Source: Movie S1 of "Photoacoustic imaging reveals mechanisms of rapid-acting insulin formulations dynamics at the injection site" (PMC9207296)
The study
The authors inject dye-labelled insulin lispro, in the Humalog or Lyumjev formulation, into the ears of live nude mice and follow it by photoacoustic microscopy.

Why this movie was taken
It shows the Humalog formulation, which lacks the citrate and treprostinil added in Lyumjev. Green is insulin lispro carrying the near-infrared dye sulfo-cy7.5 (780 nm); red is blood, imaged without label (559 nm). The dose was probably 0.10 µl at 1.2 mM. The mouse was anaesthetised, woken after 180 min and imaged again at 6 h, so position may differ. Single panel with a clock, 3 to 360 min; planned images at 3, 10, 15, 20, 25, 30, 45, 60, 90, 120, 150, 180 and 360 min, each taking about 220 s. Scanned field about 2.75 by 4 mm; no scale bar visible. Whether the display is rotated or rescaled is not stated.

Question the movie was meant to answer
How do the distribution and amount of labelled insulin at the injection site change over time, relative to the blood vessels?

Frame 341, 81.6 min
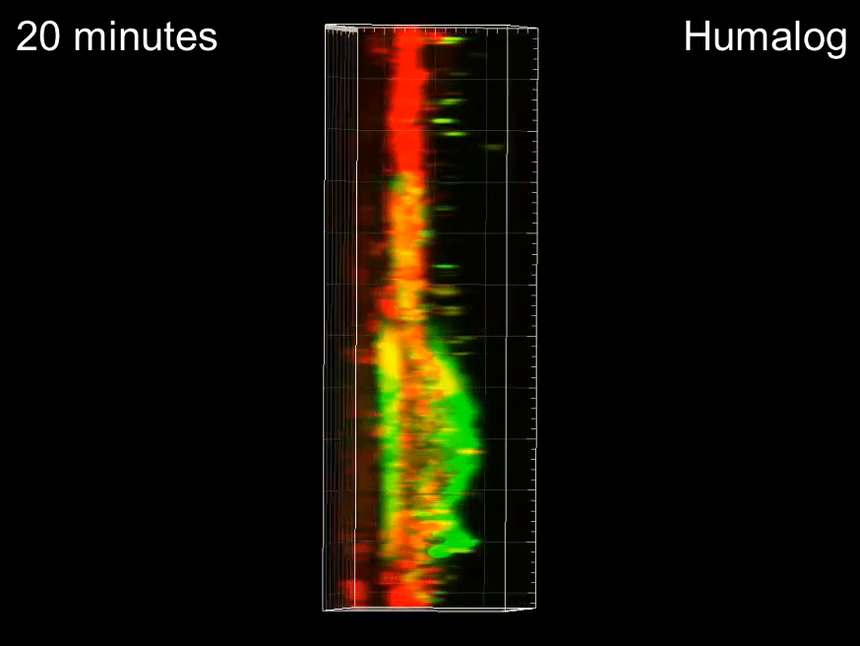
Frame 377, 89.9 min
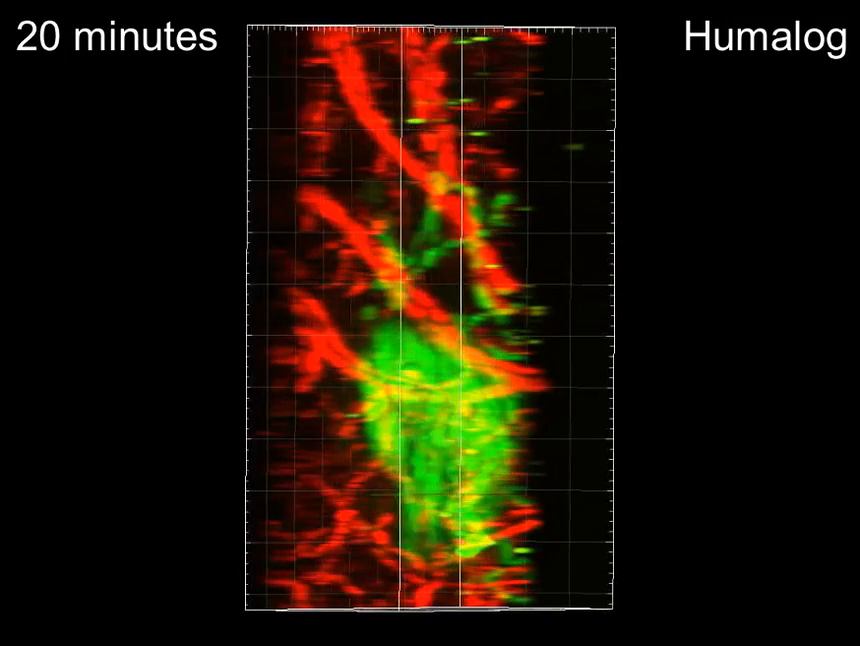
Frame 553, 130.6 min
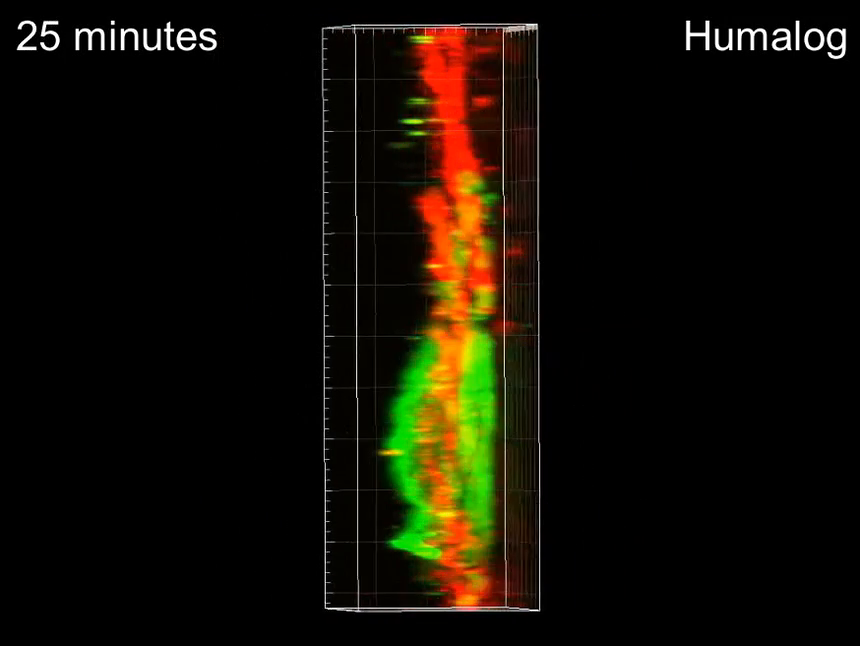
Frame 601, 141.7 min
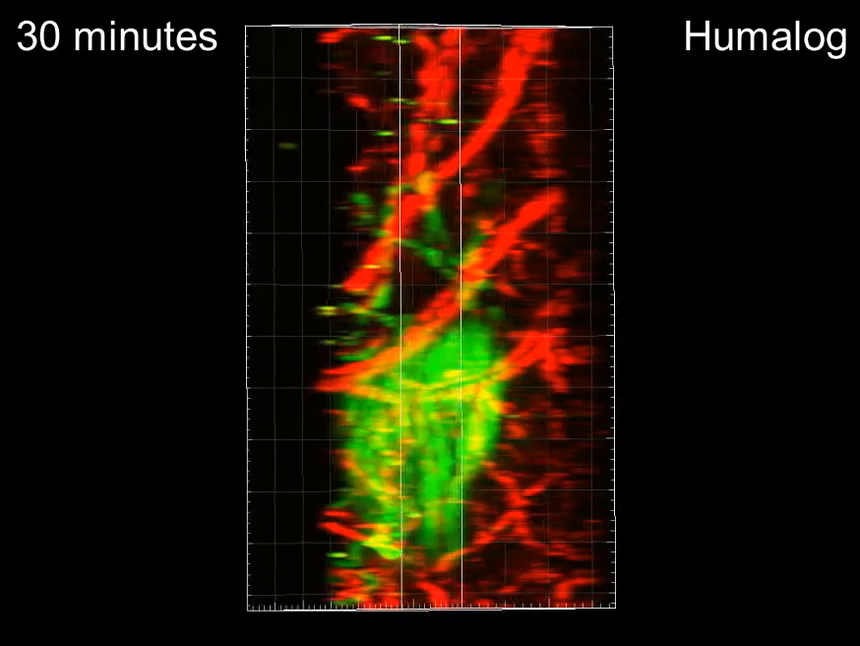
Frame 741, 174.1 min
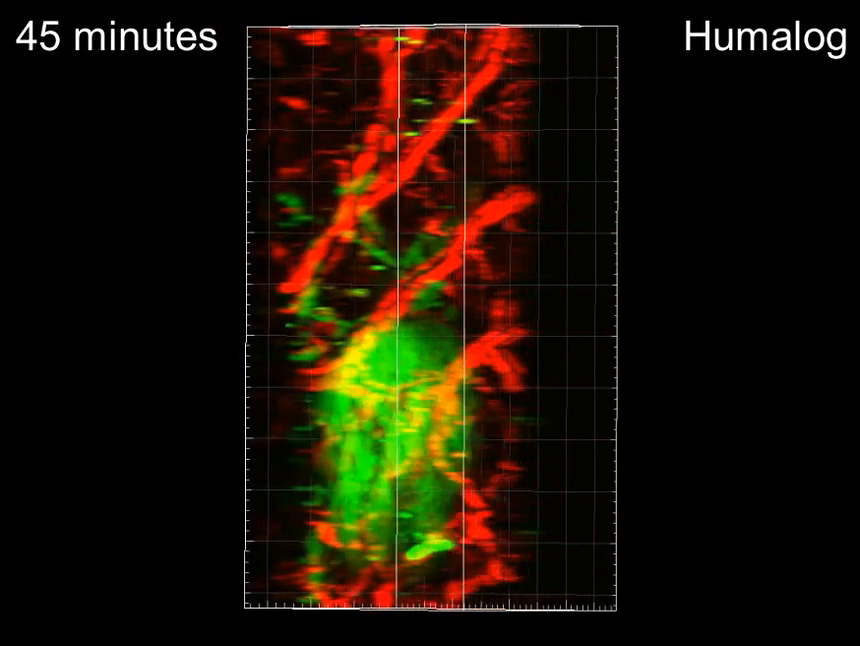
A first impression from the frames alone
One depth compartment retains lispro while the opposite one empties. Seen: in edge-on views the bulge falls to a faint haze between 30 and 120 min, while the sheet on the other face stays bright to 180 min and is the main layer left at 360 min. Known: mouse ear has a central cartilage sheet. Inference: the sheet may be lispro held in or on cartilage, or in skin beyond it with poorer exchange. Display saturation could hide loss.

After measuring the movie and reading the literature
Deep dye layer outlasts the shallow one
In both mouse ears filmed, injected dye-labelled insulin formed a domed upper layer that faded within about two hours and a flat lower sheet that outlasted it, but optical shading and display clipping prevent the movies from showing how much of this is slower clearance.

Tests that would settle this cannot be run here: unclipped volumes corrected for light loss, sections with a cartilage stain, and injection from the other face.

A tenth of a microlitre of labelled lispro in a mouse ear forms two layers. A dome rises above the main vessels; a flat sheet lies beneath them. In 2 of 2 ears the dome fades first. In Humalog the dome falls from 207 to 52 between 3 and 150 min, while the unclipped end of the sheet rises from 131 to about 180 and stays there. In Lyumjev the dome is near background by 120 min and the sheet is not.

Several measurements weaken 'retention'. The sheet's centre is clipped from about 15 to 150 min, and background brightness rises threefold by 360 min. The sheet brightens early, as it would if the dome were shading it; I estimate about two optical-density units at the start, and the authors used a smaller dose for quantification for this reason. The sheet also fades by 360 min, most clearly in Figure 2.

Equal fractional loss can be argued against in only 1 of 2 ears. In Lyumjev the sheet-to-dome ratio rises 7.1 to 9.5 fold from 45 to 180 min, against an estimated 2 to 4 fold from lost shade, although the 45 min view is not fully edge-on. In Humalog it rises 2.1 to 2.2 fold from 45 to 150 min, which lost shade could supply. I put real slower clearance of the deep layer at about 60%.

What the sheet is remains untested. Its flatness, its place below the vessels and faint deeper blood signal fit cartilage. Its round gaps, about 75-82 um across, look like the sebaceous glands this group names in the same tissue (PMC9534965) and fit far-side dermis. The gaps emerge as the dome fades, but weak early traces leave shadowing possible. Detector edge enhancement and altered dye absorption (PMC10704085) are also open.

The source paper prints the effect in Figure 2C for both formulations, but its text uses the panel for tissue expansion and fits the bolus as a whole. What is left as new is a reading of a published panel, in two ears. Supplementary figures were not available. No closer report appeared in the searches.

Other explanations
1) Shading by the dome (about 90% that it contributes; about 35% that it explains most of the apparent retention). For: mean starting column 2.1 and 1.8 OD; sheet brightens as the dome empties in 2 of 2 ears; Lyumjev sheet dimmest under the brightest dome at 3 min (r=-0.61); authors lowered the dose for quantification. Against: in Humalog dome and sheet are positively correlated along the ear (0.29 to 0.82); the late Lyumjev rise exceeds the estimate. A negative Lyumjev correlation persists when the dome is nearly gone (-0.21 at 180 min), so part of it is layout, not shade.
2) Clipping and rising gain: real distortion; cannot by itself make two layers diverge in one frame if the display is linear.
3) Photoacoustic edge enhancement: a 42 MHz detector brightens top and bottom faces of one thick bolus, and the lower face stays sharp against a firm boundary. About 20%; untested.
4) Altered dye absorption in a new environment, as this group met with a labelled antibody (PMC10704085). About 15%; untested.
5) Bleaching: below 5%; the paper reports stability over 21 scans in a dead ear.
6) Movement: low to 180 min; the 360 min view is remounted.

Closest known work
Nearest, opened: PMC9207296 (source). Same ears; Figure 2C displays the effect. Left as new: only the layer-by-layer reading of it, the measured ratios and the caution about shading.
PMC9534965, opened in part: same group, labelled antibody in the mouse ear; circular structures at chosen depths called sebaceous glands. Same preparation; no layer clearance in the passages read.
PMC10704085, opened in part: same group, antibody; total signal rose at 6 and 24 h and was put down to changed dye absorption. No layer comparison in the passages read.
Not opened, abstracts only: PMC4529466 (intradermal insulin infusion in people acts faster than subcutaneous); PMC9297664 (cationic carrier in joint cartilage).

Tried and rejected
Absolute loss in the sheet centre: impossible, clipped. Background as a gain standard: source unknown, kept as a caution. Hole test (are the round gaps in the sheet, or shadows of gaps in the dome?): at late-hole positions contrast in Humalog was -5.5 at 3 min (14 of 22 dark, p=0.0015), -13.0 near 20 min (16 of 22), -39.5 near 90 min (22 of 22), late -43; Lyumjev -4.4 at 3 min (p=0.057, n=12), -7.0 near 20 min (10 of 13, p=0.006), -23.7 at 90 min (13 of 13). Holes appear mainly as the dome fades, but weak early darkening means a shared structure or shadow is not excluded. A first run of this test crashed before Humalog. My first draft gave the Lyumjev sheet range by eye; it is replaced by a check. Searches for ear depth compartments, insulin in cartilage and ear lipocartilage found no match.

